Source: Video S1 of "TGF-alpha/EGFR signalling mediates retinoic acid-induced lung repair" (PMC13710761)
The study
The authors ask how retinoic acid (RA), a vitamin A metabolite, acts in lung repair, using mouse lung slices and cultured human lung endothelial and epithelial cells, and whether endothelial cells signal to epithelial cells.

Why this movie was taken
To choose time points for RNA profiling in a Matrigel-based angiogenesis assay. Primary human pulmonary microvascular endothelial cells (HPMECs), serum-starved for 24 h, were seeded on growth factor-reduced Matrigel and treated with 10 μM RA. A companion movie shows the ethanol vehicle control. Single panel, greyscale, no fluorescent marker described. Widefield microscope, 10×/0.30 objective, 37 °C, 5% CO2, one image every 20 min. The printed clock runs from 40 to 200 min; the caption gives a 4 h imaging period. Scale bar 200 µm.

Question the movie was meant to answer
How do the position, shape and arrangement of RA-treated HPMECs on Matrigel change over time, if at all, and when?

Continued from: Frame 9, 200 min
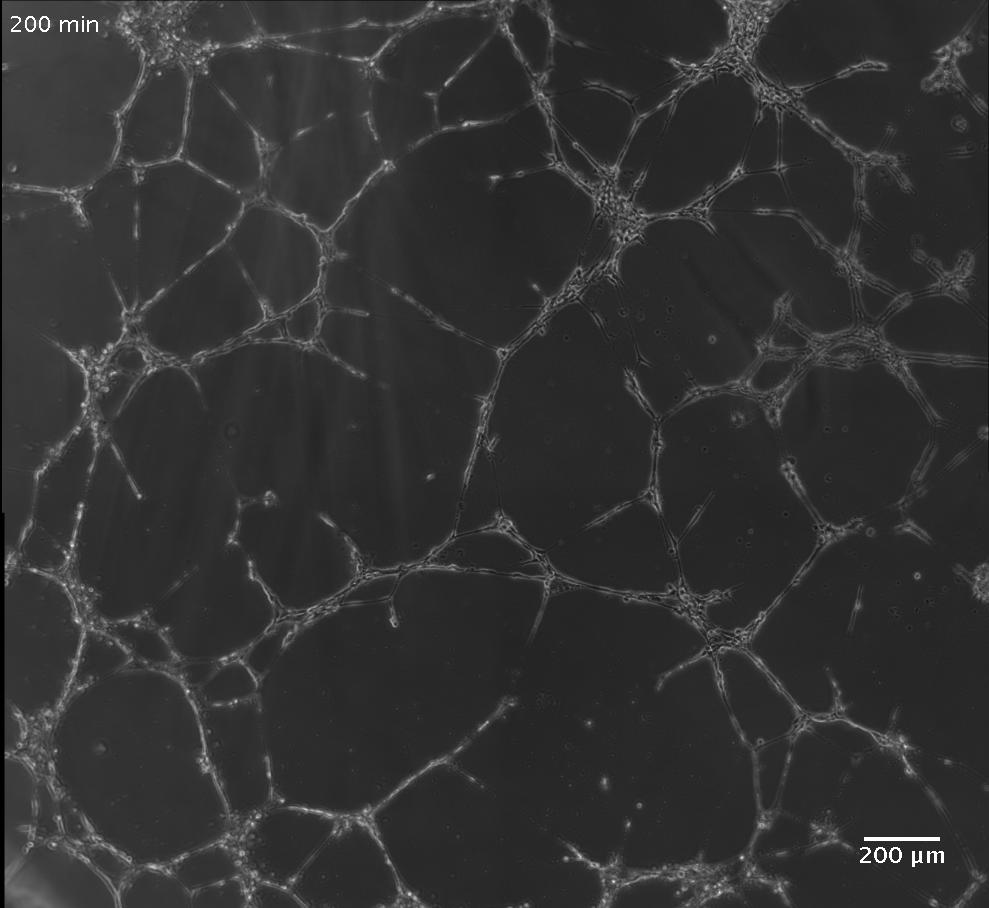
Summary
Human lung endothelial cells on Matrigel built a cord network, then tightened and partly dismantled it. At 40 min most were compact and rounded, singly or in short chains. By 60 min many had elongated, extended processes and joined end to end. From 60 to 100 min separate cords linked up: the largest connected piece rose from under 30% of the cell-covered area to about 70–85%. Sprouts went on closing loops to 120–140 min, latest where cells were sparse. Cells then packed into junctions, neighbouring cords zipped together, and thin bridges parted faster than new ones formed. From 120 to 200 min the number of closed loops fell by about half and total cord length by about a quarter.

In other work, umbilical vein endothelial cells form cords on Matrigel mainly by stretching toward neighbours, with little migration or division [PMC3013101]. In carcinoma cells on the same gel, myosin II contraction enlarges the cell-free holes and can tear the cell–gel layer [PMC6834294]. The same tension probably straightens cords and overloads sparse bridges here. No molecule is visible in this movie.

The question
The movie clearly shows when the treated cells change, up to a printed 200 min: elongation by 60 min, linking at 60–100 min, most loops at 120–140 min, and compaction with bridge loss from 140 min on. Sensible sampling points would be early assembly, loop closure and late remodelling.

It does not show that RA causes or alters any step. The vehicle movie follows a similar order: round cells elongate, form cords by about 120 min and then tighten, so RA is not needed for assembly. That field keeps a large cell-poor centre and looks less connected, but a curved edge sweeps through it, cell coverage is uneven and there is one field per condition, so no difference can be assigned to RA. In embryonic stem cell-derived endothelial cells, RA reduced tube formation through RAR [PMC9171939]; this movie neither supports nor contradicts that.

The clock also needs care. In both movies, successive frames differ most between 120 and 140 min, and in the RA movie the whole field shifts by about 50 µm there. The caption gives 4 h but the clock ends at 200 min, so a longer pause at that step is possible; later times are then underestimated.

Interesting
Small loops collapse while large ones persist. The central loop became a compact junction by 140–160 min and part of a thick cord by 180 min. Once the field shift is removed, the upper end of the central cord moved about 100 µm toward it from 120 to 200 min. This could be tension-driven coarsening. Confidence is high for the movement and moderate for the cause; test with loop tracking, laser cutting and low-dose blebbistatin.

Bridges fail gradually, and one did so reversibly. The oblique cord parted, rejoined and parted again (140, 160, 200 min). The lower-middle strand thinned to beads at 160 min, then its gap widened to about 125 µm at 180 min with the stumps still aligned. Aligned matrix or unseen tethers may guide repair. Confidence is high for the breaks and low for the cause; test with labelled laminin and membrane dye at shorter intervals.

Early chains predict later cords, notably the long lower-middle one. Initial contacts may set the layout, or seeding density may. Confidence is moderate; test with patterned seeding and VE-cadherin blockade.

